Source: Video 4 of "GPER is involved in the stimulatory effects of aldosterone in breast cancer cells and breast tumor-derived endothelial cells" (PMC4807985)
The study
The authors test how the hormone aldosterone acts on SkBr3 cells and on endothelial cells isolated from human breast carcinomas (B-TEC), and whether the mineralcorticoid receptor and the G-protein estrogen receptor GPER are involved.

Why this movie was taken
It is one of a pair of live B-TEC films, vehicle and 10 pM aldosterone; this one is probably the aldosterone film. Cells were plated in 24-well plates, kept in 2.5% charcoal-stripped serum at 37°C and 5% CO2. Single panel, greyscale transmitted light, no fluorescent marker. Stated imaging: every 10 min for 10 h, shown at 10 images per second; many file frames are repeats. Scale bar 100 µm. White circles were added by the authors and are not explained. The last frame is almost black.

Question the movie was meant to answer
How do the cells behave over the recording, in position and shape, under this treatment?

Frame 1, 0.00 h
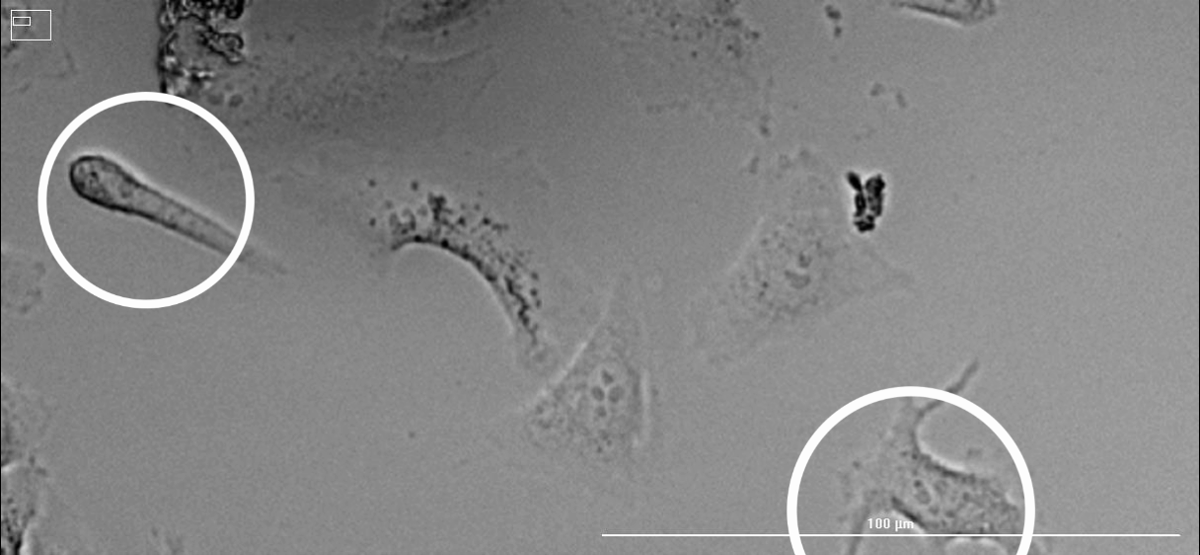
These are probably endothelial cells from human breast carcinomas, sparse enough that most can move without the junctions that hold them in a vessel lining. Such cells crawl by pushing out a thin lamella through actin polymerisation, gripping the substrate with integrin adhesions, then using myosin contraction to pull the body and release the rear. The experiment asks whether aldosterone changes this cycle. The hormone classically acts on the mineralocorticoid receptor to alter transcription, and the study tests whether GPER also takes part, possibly through faster kinase signalling. Charcoal-stripped serum lowers background steroids, though this film has no label proving that hormone is present.

At the start, the cells are attached and differ widely in shape. Two central cells are spread so thin that nucleoli show through and their margins almost vanish. Between them and the circled club-shaped cell, a crescent-shaped cell holds dark granules, probably vesicles or lipid droplets, along a taut concave edge, as expected where contractile actin spans adhesions. The club-shaped cell has a thick rounded end and a tapering process, suggesting polarity, but one frame cannot tell which end leads. The other circled cell extends several arms around concave edges. Migration itself cannot yet be judged.

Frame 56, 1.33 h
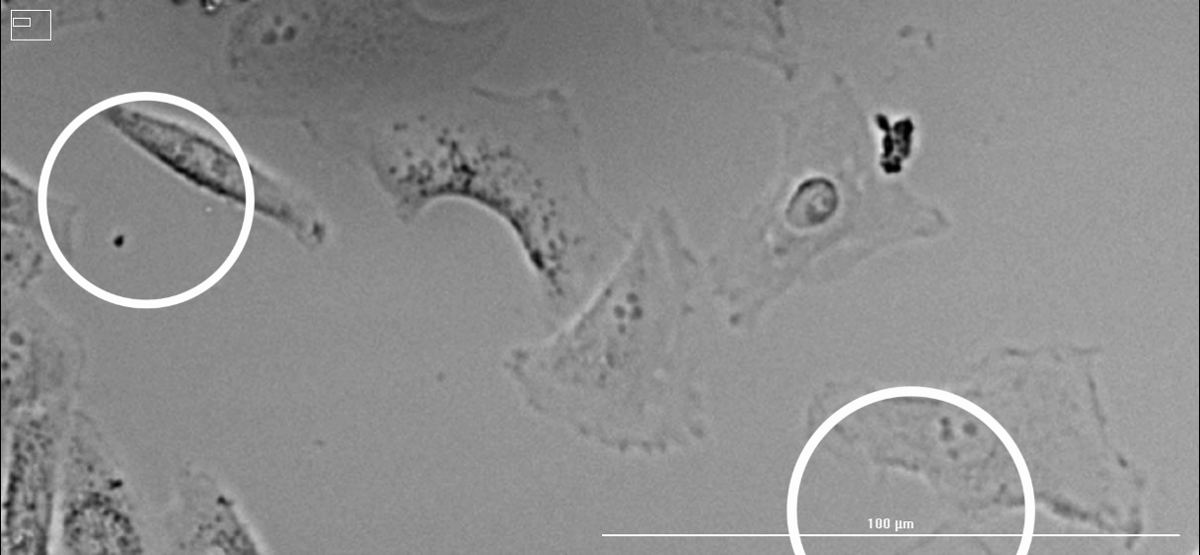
The cells are remodelling their edges faster than they travel. The whole field shifts together, debris included, so apparent displacement, including the cells entering at the lower left, is not good evidence of migration.

The circled multi-armed cell fills the gaps between its arms with thin lamella within about 0.9 h, probably by actin-driven spreading between existing adhesions. The circled club-shaped cell redistributes its body toward the former thin process and becomes a spindle. Its ends barely advance beyond the field shift, so this is repolarisation or partial spreading, without clear crawling yet.

The crescent cell keeps its contractile concave edge while a broad lamella becomes visible on the opposite side, suggesting a front and rear. Its neighbour beside the dark debris instead draws in between pointed corners as its nucleus becomes prominent, probably through contraction thickening the centre. Sharper focus may exaggerate the new margins and nuclear outline. Without the control, none of this can be assigned to aldosterone.

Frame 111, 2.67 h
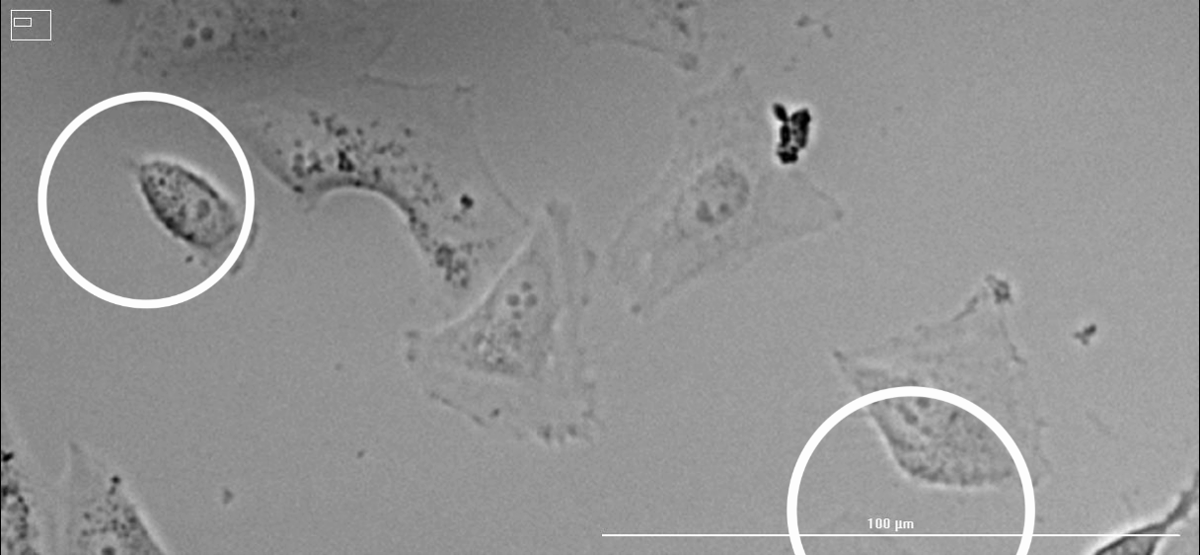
The circled spindle cell has now completed a crawling step, with the former thin process as its front. That end first widens into a faint lamella, consistent with branched actin pushing against new adhesions. Between 1.99 and 2.23 h the opposite end lets go and snaps in by nearly 20 µm, trailing a fine strand that is probably a retraction fibre. Measured against its stationary neighbours, the body moves roughly 20 µm toward the crescent cell. The front gains far less than the rear loses, so the cell ends short and thick, as if stored tension were released when rear adhesions failed.

The other circled cell also takes a step, away from the anchored cells. The arm pointing toward the triangular cell shrinks from about 1.5 h, and its last part comes in by roughly 10 µm between 1.82 and 1.99 h, while the nucleus shifts about 10 µm the other way. Its opposite corner reaches outward and ruffles, its trailing edge rounds and its body thickens, as expected when the rear gives way behind an established front.

The crescent and triangular cells barely travel. The cell beside the debris flattens again, its nucleus broadening, so its earlier contraction was probably transient. An aldosterone effect remains untestable here.

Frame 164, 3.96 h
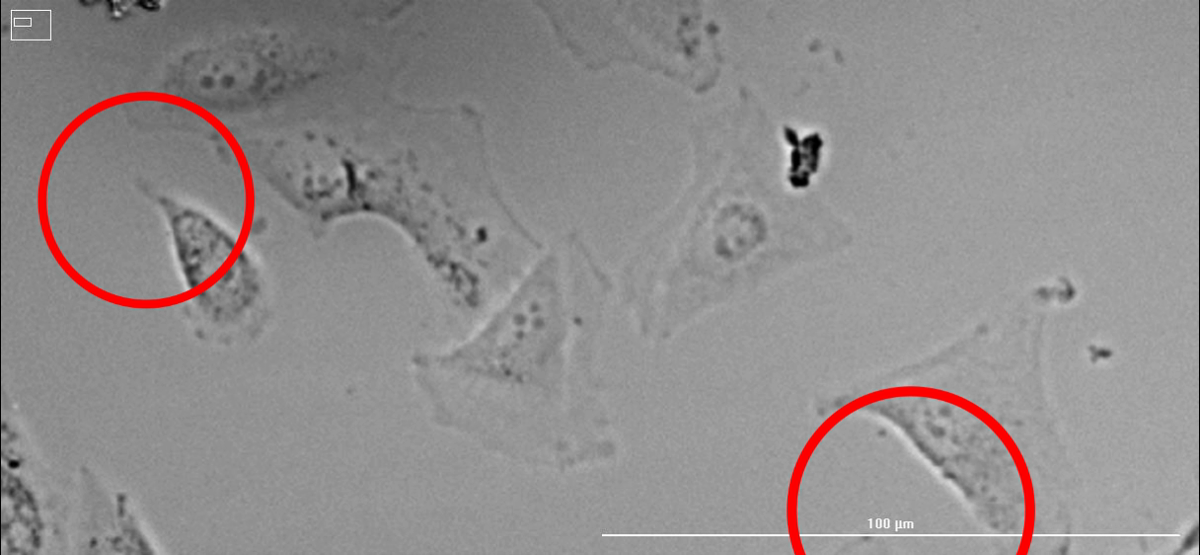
The circled spindle cell is starting a second crawling cycle, this time led by its front rather than by rear release. Measured against stationary neighbours, its lamella fans out and gains roughly 10 µm while the opposite tip hardly moves, so the rear is drawn into a taut, narrow tail, probably still held by adhesions. The lamella swings away from the crescent cell without visibly touching it, the clear gap staying several micrometres wide. Between 3.74 and 3.96 h granular cytoplasm pours into the lamella, as expected when myosin contraction drives the body into newly anchored territory.

The other circled cell stretches in place. Two corners reach outward, and its rounded trailing edge straightens by about 3.1 h, then becomes slightly concave, suggesting a contractile actin arc rebuilt between adhesions.

The crescent cell keeps its arc. The dark material beside its nucleus looks like clumped granules in some frames and a solid bar in others, yet stays in one place and changes little in amount. Clustered organelles or a nuclear fold could both look like this, and changing focus explains much of the flicker.

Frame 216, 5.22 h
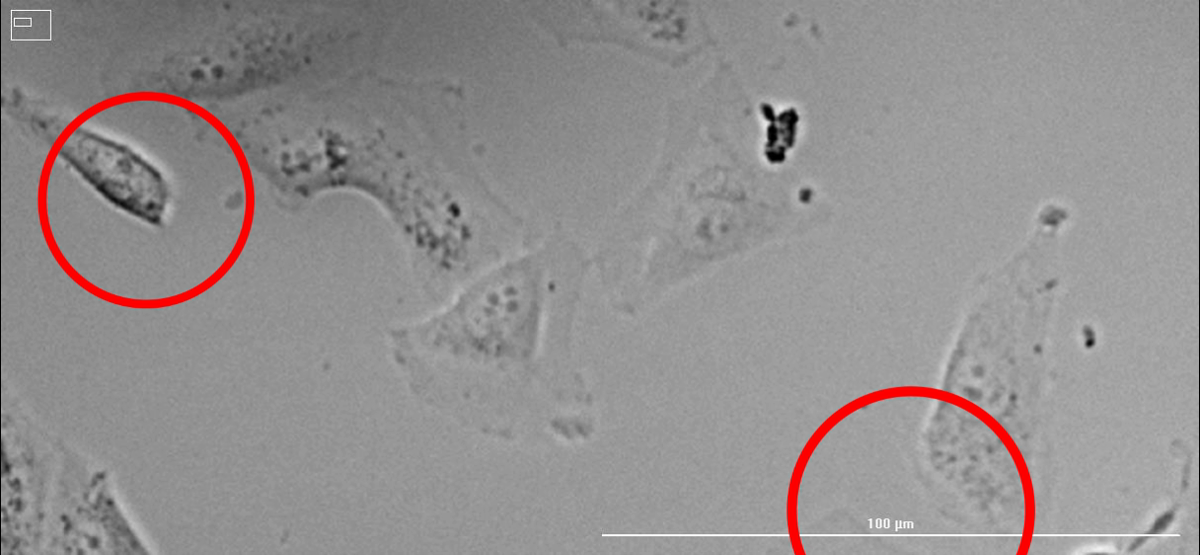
The circled spindle cell reverses polarity, so the earlier second crawling cycle toward its fanned lamella was aborted. What I called its held rear tail becomes the new front. Measured against stationary neighbours, this process starts lengthening by 4.17 h and gains at least 20 µm. The old lamella narrows by about 4.5 h, then snaps in about 10 µm between 4.59 and 4.81 h, leaving a blunt, thickened rear. The nucleus travels about 20 µm, away from the crescent cell. Probably Rac-driven protrusion shifted to the tail while Rho-myosin contraction took over the lamella; the trigger is unknown, and no contact with a neighbour is seen beforehand.

The other circled cell loses a side arm, which shortens from about 4.2 h and is gone by 4.8 h, and its taut concave edge becomes a rounded margin, as expected when an adhesion supporting an actin arc fails. It now elongates behind its ruffling far corner.

The crescent cell's dark material stays clumped beside the nucleus, looking now like a bar, now like granules, so neither organelles nor a fold can be preferred. Its arc persists with little travel.

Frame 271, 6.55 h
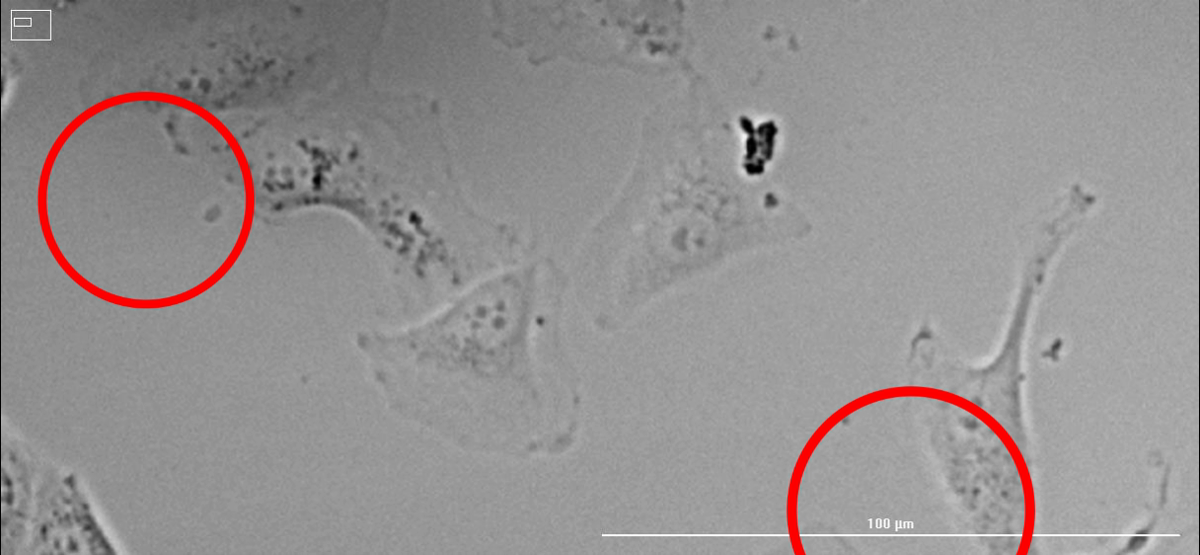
The circled spindle cell completes the reversal begun earlier and moves almost entirely out of view, confirming its former tail as the new front. Its blunt rear tapers to a point by 5.66 h, trailing a fine strand, probably a retraction fibre. Relative to its stationary neighbours, the rear then travels about 25 µm by 6.33 h, more than half of it after 6.12 h. The visible body shortens and thickens at 6.12 h, suggesting myosin contraction against a front anchored outside the field. Simple detachment is less likely given the sustained direction.

The other circled cell does not follow its far corner as expected. That tip extends about 10 µm while the region behind it collapses into a narrow stalk, its concave margin deepening from 5.87 h, and the nucleus moves only about 5 µm. A second ruffling protrusion appears beside the body by 6.33 h, so competing fronts are probably pulling on it.

The crescent cell's concave edge darkens into a thicker band, perhaps a reinforced actin bundle, without travel.

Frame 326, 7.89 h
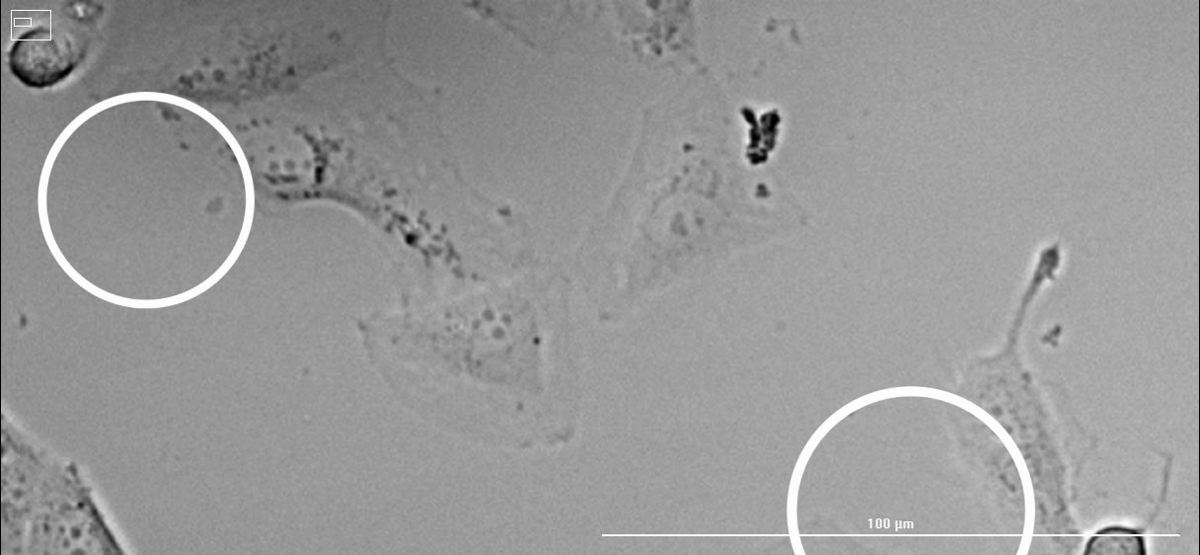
The circled cell with the far protrusion gives up that front. Its stalk thins and the ruffled tip condenses into a dark knob by 7.23 h. The tip then withdraws roughly 12 µm relative to its neighbours, nearly all after 7.4 h. This order suggests that protrusion stopped first, then adhesions failed and myosin tension reeled in the arm. The competing side ruffle also disappears, while thin lamellae spread around the body by 7.89 h, so the cell probably redirects actin assembly toward several margins.

A spindle cell, probably the one that had left, reappears where it went out and extends about 15 µm into view, weakening my claim of sustained direction. It then rounds between 7.45 and 7.89 h, becoming thick and refractile. A nucleolus is visible early in the rounding, which argues against mitosis. Another round cell is visible beside the arm-withdrawing cell by 7.04 h; detachment, division or early death could all look like this.

The triangular cell's taut edge facing the crescent cell fades and its upper corner draws back, probably through lower contractility, though focus contributes. The crescent cell's thin lamella, with small dense tips, now occupies much of the space that corner gave up.

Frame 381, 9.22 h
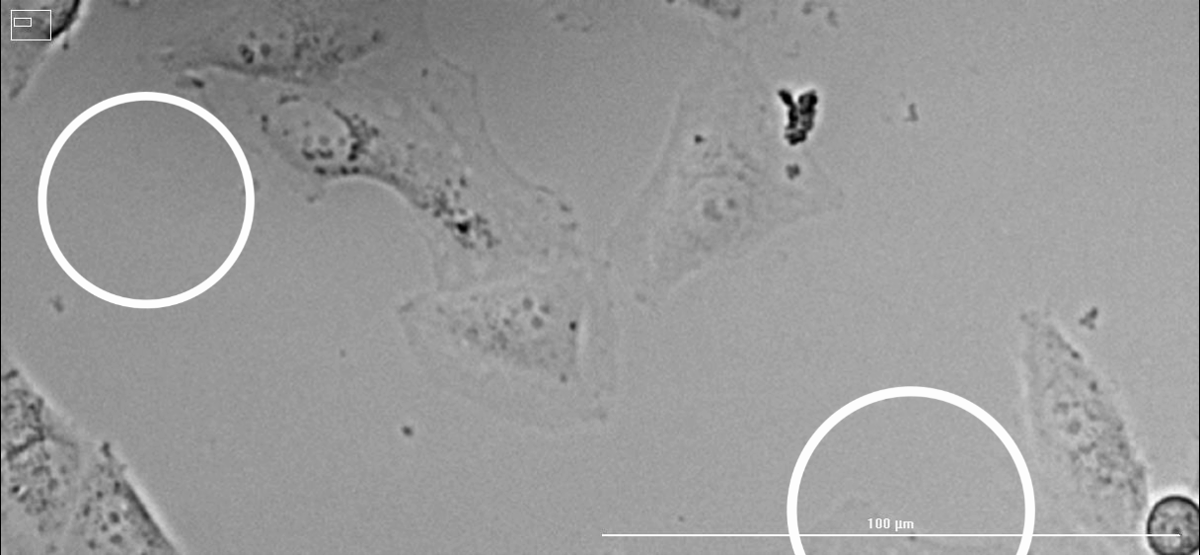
The cell with the arrested protrusion finishes reeling in its arm, confirming that this front was abandoned. The arm holds until about 8.1 h, then shortens and merges into the body by 8.54 h as a lamella broadens along one side of it. Relative to neighbouring debris, its tip retreats about 15 µm in all, as expected when myosin tension outlasts failing adhesions. The cell is not simply collapsing in place, because its nucleus moves roughly 8 µm farther from the anchored cells, mostly by 8.5 h. The thin veil on the leading flank withdraws and a pale strip remains on the opposite flank, so my suggestion that actin assembly was redirected to several margins holds only briefly.

The rounded cell that was probably the former spindle still shows one nucleus with a probable nucleolus at about 8.1 h. It flattens at its edge by 8.54 h and has a tapered process by 9.22 h. This argues against death and makes division less likely than a passing contraction, although much of the cell is out of view. The other round cell stays round, without cleavage and only about 10 µm wide, making ordinary mitosis less likely than detachment or injury.

The crescent and triangular cells remain anchored, with little net travel.

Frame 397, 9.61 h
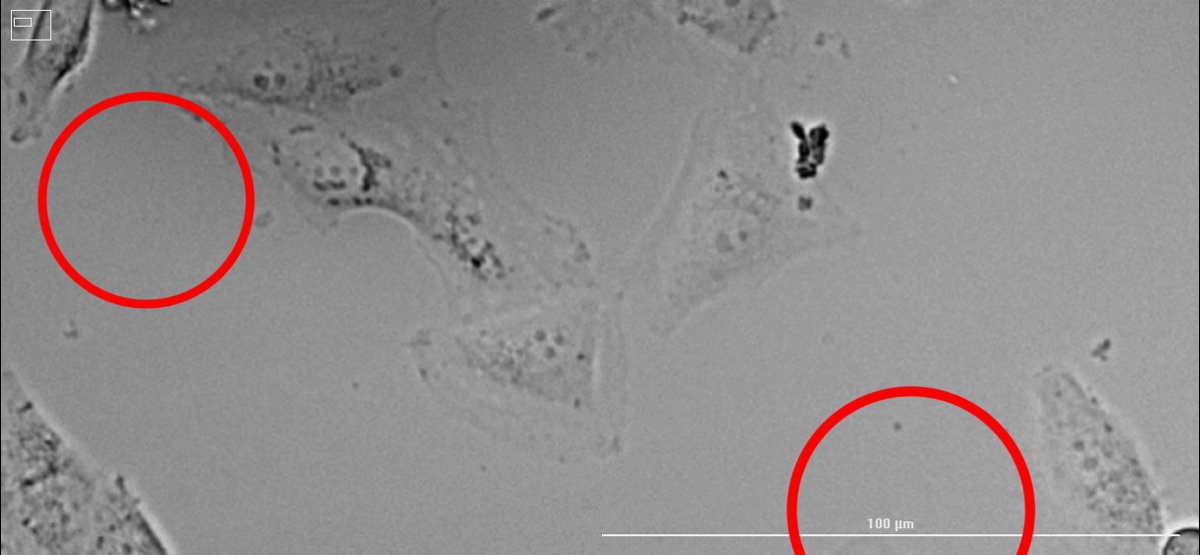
The system changes little in this last interval, and the change that does occur is slow rear tightening rather than a new crawling step. The cell that reeled in its far arm continues to shorten from that end. Measured against the debris beside it, the tip recedes gradually by about 4 µm and turns from pointed to blunt, probably because residual myosin tension is drawing in the last weakly held edge.

The former spindle cell comes further into view mainly through field shift. It is elongated with a tapered process, which strengthens the case for respreading. No daughter pair is visible, although part of the cell remains hidden.

The crescent, triangular and debris-side cells hold their shapes and positions, so their adhesions and contractility are probably balanced.

The authors' circles have stayed where they were first placed and now surround mostly empty substrate, probably to show vacated starting positions. Field drift makes the circles an unreliable measure: against fixed debris, the arm-withdrawing cell has indeed moved about 40 µm, but the circles alone cannot show that, and without the control this does not demonstrate an aldosterone effect.

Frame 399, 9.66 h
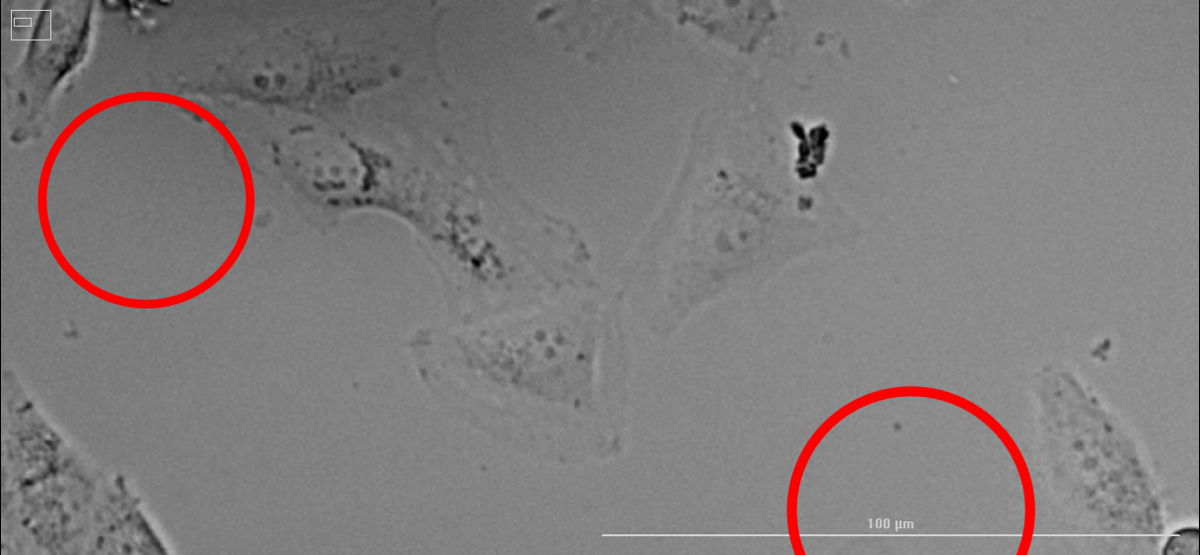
The cells show no movement or change of shape here: every margin, nucleus and granule cluster keeps its place. These 0.05 h, about 3 min, are shorter than the 10 min sampling interval, so the frames are probably repeats of one exposure and cannot show that crawling has stopped. The uniform dimming is a fade-out, not cells thinning or dying.

The end state therefore stands. The crescent cell still holds its concave, probably contractile edge, the arm-withdrawing cell remains compact, and the small round cell beside it has neither respread nor divided. Over the recording, the two circled cells repolarised and retracted repeatedly while their central neighbours stayed anchored. This shows that motility differs between cells in one dish, but it does not show what aldosterone adds.

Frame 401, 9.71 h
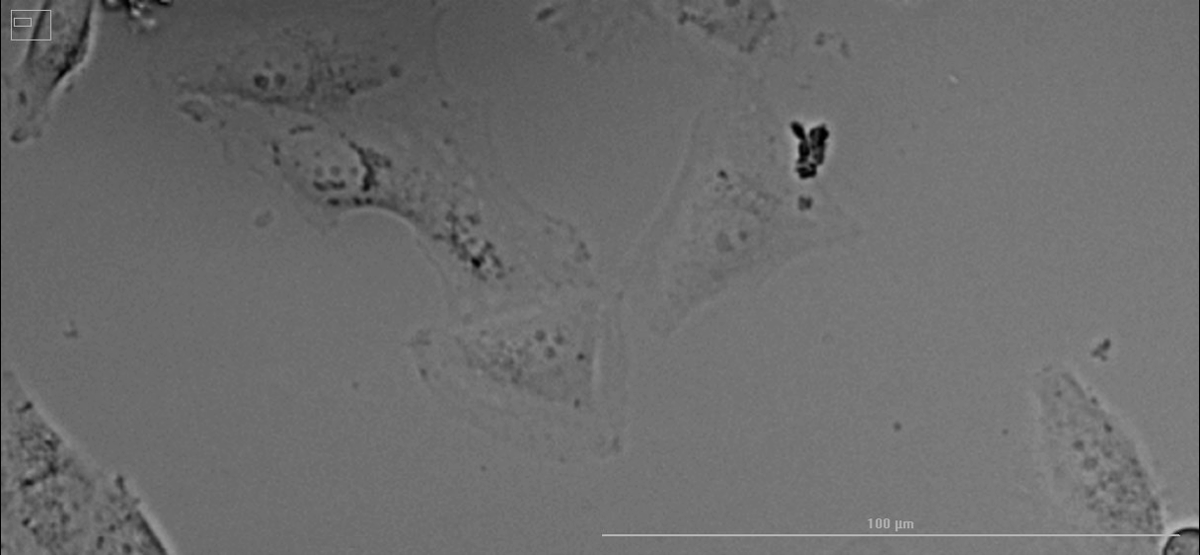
The cells do not change over these 0.05 h. Nuclei, granules and margins all keep their places, as expected if this is still the same exposure, and the further dimming belongs to the fade-out.

Removing the circles uncovers the crescent cell's far end. A very thin sheet runs from the nucleus along the border of the neighbouring cell to a small, dense tip about 25 µm away. This is not a new protrusion, because part of the tip already showed inside the circle's rim. The tip is probably a thickened, adhesion-held end or a small ruffle, and one still view cannot tell which. It suggests the cell is anchored well beyond its concave edge, which would help explain why it travelled so little. My earlier description of the circles as surrounding mostly empty substrate therefore needs a small correction: one rim was covering this cell's thin margin.

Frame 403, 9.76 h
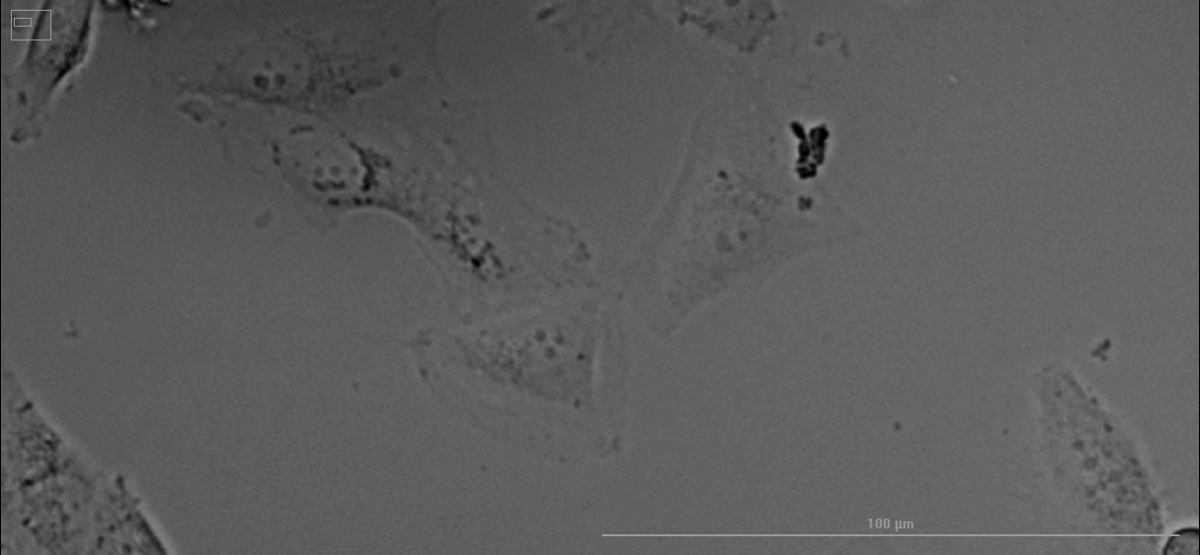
The cells do not change over these 0.05 h. Every nucleus, granule and margin keeps its place, so this is probably still the same exposure. The thin lamellae of the triangular and debris-side cells grow harder to see only because the fade-out lowers their already weak contrast, not because they retract.

The held view does help with the crescent cell's dark material. Separate granules and short rows ring its oval, nucleolus-bearing nucleus, with a nearly continuous bar along one side and a second cluster farther along the cell body. Granules spread around the nucleus fit clustered organelles, perhaps lysosomes or lipid droplets. The bar is still where dark material lay hours earlier, so whatever forms it is a lasting feature of this cell, and a fold or steep edge of the nucleus could contribute. Without a label, neither the organelle nor the transport that gathers it can be identified.

